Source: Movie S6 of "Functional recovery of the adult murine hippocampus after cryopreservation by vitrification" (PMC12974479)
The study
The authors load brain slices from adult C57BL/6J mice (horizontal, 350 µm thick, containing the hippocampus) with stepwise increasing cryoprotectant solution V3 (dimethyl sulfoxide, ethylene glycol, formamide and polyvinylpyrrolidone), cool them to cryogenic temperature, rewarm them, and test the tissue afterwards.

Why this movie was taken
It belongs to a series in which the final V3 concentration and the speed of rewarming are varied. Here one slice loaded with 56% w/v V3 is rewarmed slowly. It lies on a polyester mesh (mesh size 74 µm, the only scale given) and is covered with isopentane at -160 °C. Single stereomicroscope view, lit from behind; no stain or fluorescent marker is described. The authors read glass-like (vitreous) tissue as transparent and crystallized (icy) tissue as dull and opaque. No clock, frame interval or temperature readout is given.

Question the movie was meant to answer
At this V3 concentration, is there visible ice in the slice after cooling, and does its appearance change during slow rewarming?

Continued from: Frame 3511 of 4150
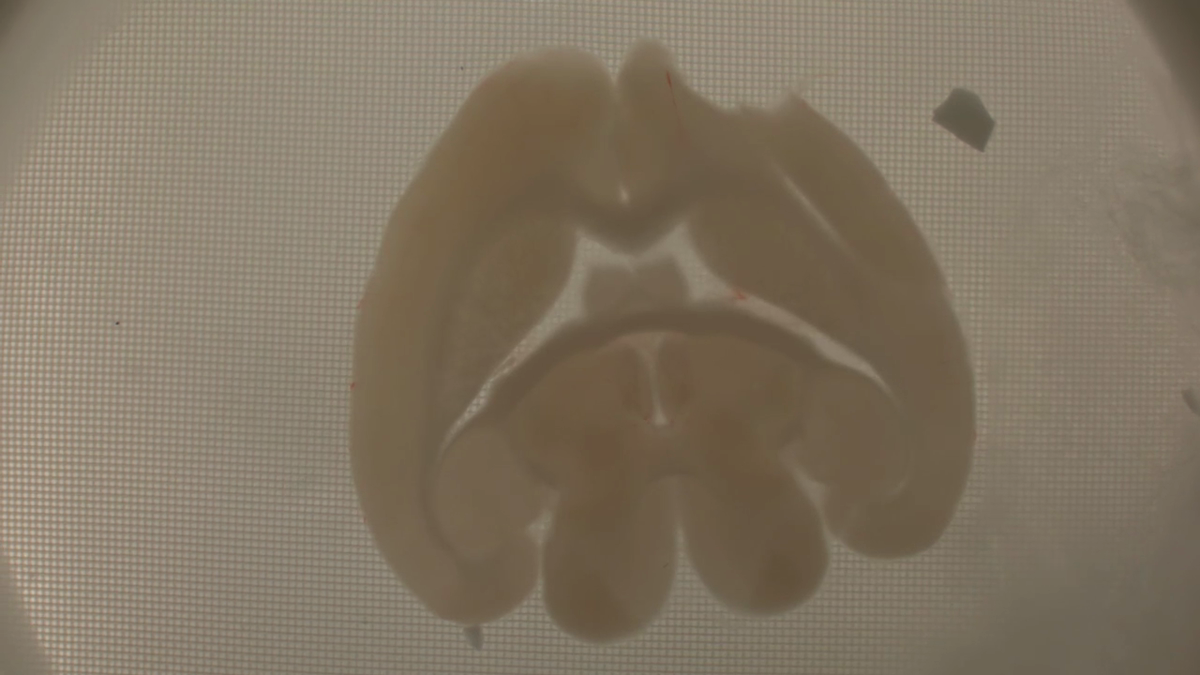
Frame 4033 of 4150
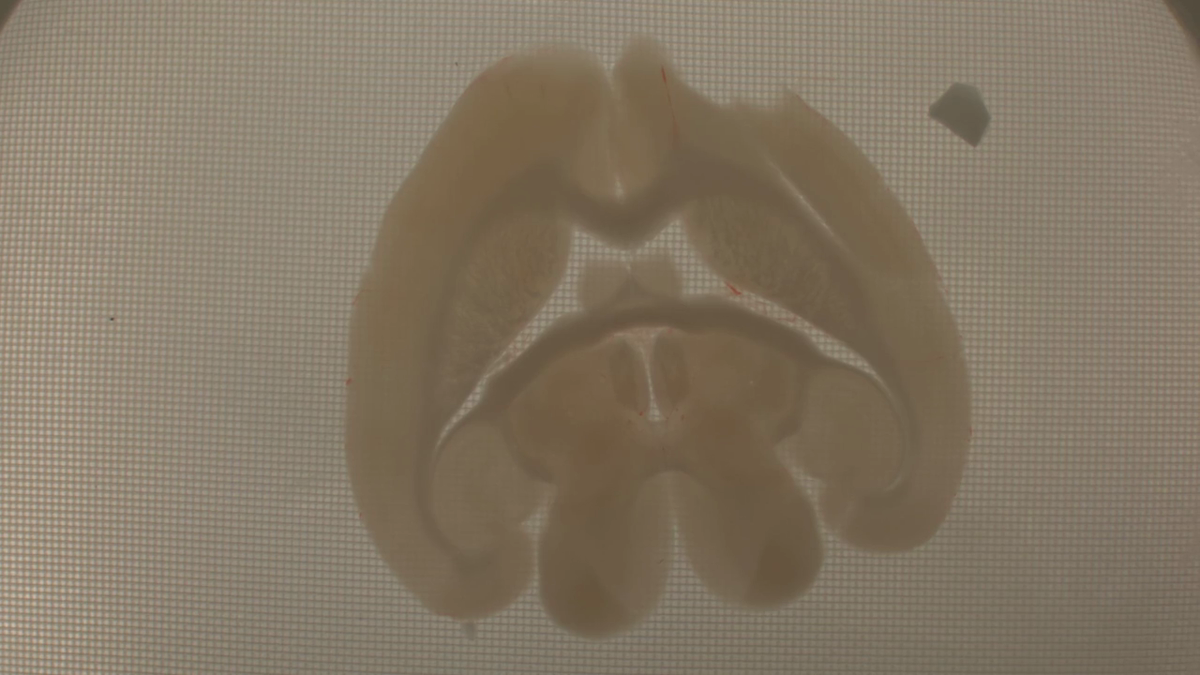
The tissue's remaining visible ice is probably melting back into the V3 liquid, and the lagging hemisphere, the one that froze last, now catches up. Early in this stretch its external capsule becomes darker than the grey matter, its striatal mottling returns and its hippocampal border darkens, matching its partner; by about frame 3750 change nearly stops. Myelin thus again dominates scattering on both sides, as before freezing, suggesting that most light-scattering ice has gone. Haze clears from the same side and sharpens the mesh, but would not reverse contrast between tissues.

The mesh returns in the ventricles as well, in step with the neighbouring tissue, so the solution there had probably frozen and melted too. The dark spots seen before warming, beside the frontal midline and in the ventricles, do not come back. Debris would probably have remained, so they were more likely ice grains from cooling that have now melted. The sharply bordered dark midbrain patches were present before freezing, so they are normal anatomy and not leftover ice.

The flake stays crisp while the tissue clears, which weakens my suggestion that it is frozen V3; water ice or solid debris fits better. The slice keeps its outline, but clouding followed by clearing means vitrification probably failed during rewarming, and cell damage remains unseen.

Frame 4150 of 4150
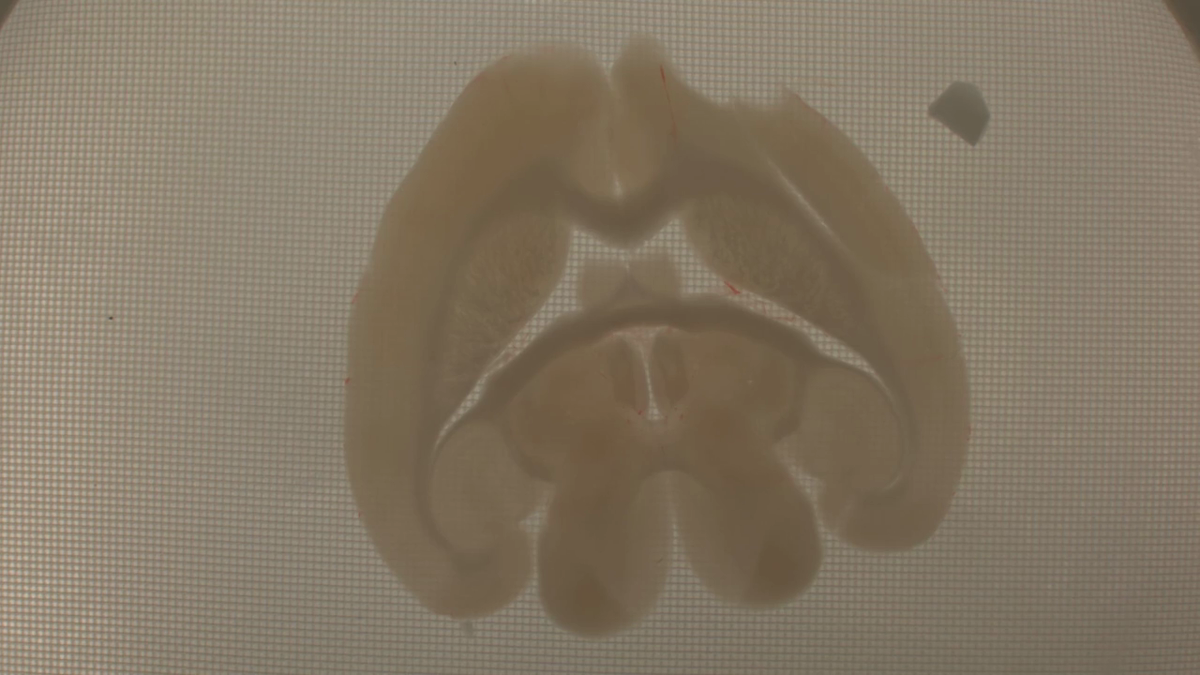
The tissue has settled in its cleared state, with most light-scattering ice probably already melted back into the V3 liquid, and no region changes measurably in this stretch. Both external capsules and the arch bordering the ventricles stay darker than grey matter, so myelin still dominates the scattering, and the mesh is clear in the ventricles without the earlier spots. The cleared tissue is not fully back to its starting brightness: the lateral cortex comes close, but the midbrain stays about 10% dimmer. Residual fine ice or tissue structure altered by freezing could cause this, though the haze that brightened the early view is an alternative.

The flake stays crisp. If it is water ice, that fits a bath still below 0 °C, since solutes make ice in V3 melt at a lower temperature; debris would look the same.

Across the movie, the slice was mostly clear before warming apart from sparse spots, probably ice from cooling, then clouded throughout, then cleared. Its 56% V3 therefore probably allowed nearly complete vitrification on cooling but not protection from ice during slow rewarming. The final clarity and intact outline do not show that membranes or synapses survived.

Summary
V3 replaces part of the water in this brain slice so that, on cooling, the tissue sets as a glass. Slow rewarming returns molecular mobility while ice is still stable, so crystals can grow before everything melts. No clock is shown, so times are frame numbers. The field is empty until the slice appears (85–109). The tissue then stays mostly translucent through about 1050, with myelinated tracts darker than grey matter and sparse dark spots, probably ice grains from cooling, beside the frontal midline and in the ventricles; drifting haze, probably frost in the isopentane, passes over it. Between about 1065 and 1522 it darkens from one hemisphere's lateral and posterior cortex to the opposite frontal cortex, probably as ice grows, and the ventricles cloud with it. Opacity levels off by about 1801, and tract contrast reverses. Scattering eases from about 2062, first in the first-frozen hemisphere, and the warm tint fades by 2989, perhaps as ice coarsens. Normal tract contrast returns in the first-frozen hemisphere by 3502 and in its partner by about 3700, probably by melting. The outline holds to 4150. Cell survival cannot be seen.

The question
After cooling, visible ice is probably slight: most tissue is clear (109–1000), but small spots, mostly no wider than one mesh opening, are scattered beside the frontal midline and in the ventricles (frames 239 and 1065 show them best). They resemble the denser spots of a 55% slice from the same series, described as partly crystallized on cooling, and they are gone once the tissue has cleared. Its appearance then clearly changes during slow rewarming: the whole slice turns opaque (about 1065–1522, near maximum by 1801), stays dull through 2467, and clears by about 3750. Opacity that respects anatomy, moves with the slice and later reverses is best explained by ice forming during slow rewarming and then melting. Two limits remain: no temperature readout marks when cooling ended, and crystals or nuclei too small to scatter light would be missed. So 56% V3 probably gave nearly complete, not perfect, vitrification on cooling, and did not prevent ice on slow rewarming.

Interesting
Myelinated tracts switch from darker to paler than grey matter while the tissue is opaque, then switch back. Myelin-rich tissue may form less scattering ice because it holds less water, or may take up V3 differently. I am confident of the reversal, less so of its cause. Cryo-Raman mapping of ice and V3, plus freeze-substitution electron microscopy, could test this.

The hemisphere that clouds first also clears first: its lateral cortex leads its partner's by about 150 frames on clouding and about 340 at half clearing. The mesh beside it also sharpens earlier. Uneven warming explains both leads; a local shortage of V3 would predict early freezing but late melting. I am confident of the order and moderately so of the cause, because haze lingers over the lagging side. Thermocouples on both sides and rotated slices would test it.

The whole-slice clouding starts in lateral cortex, away from most of the spots already present. Ice made during cooling may therefore not be the main seed for ice during rewarming; invisible nuclei throughout the tissue would be. My confidence is low to moderate, because unequal warming could set the order regardless of seeds. Cryo-X-ray diffraction during warming, comparing slices with and without cooling spots, could test it.

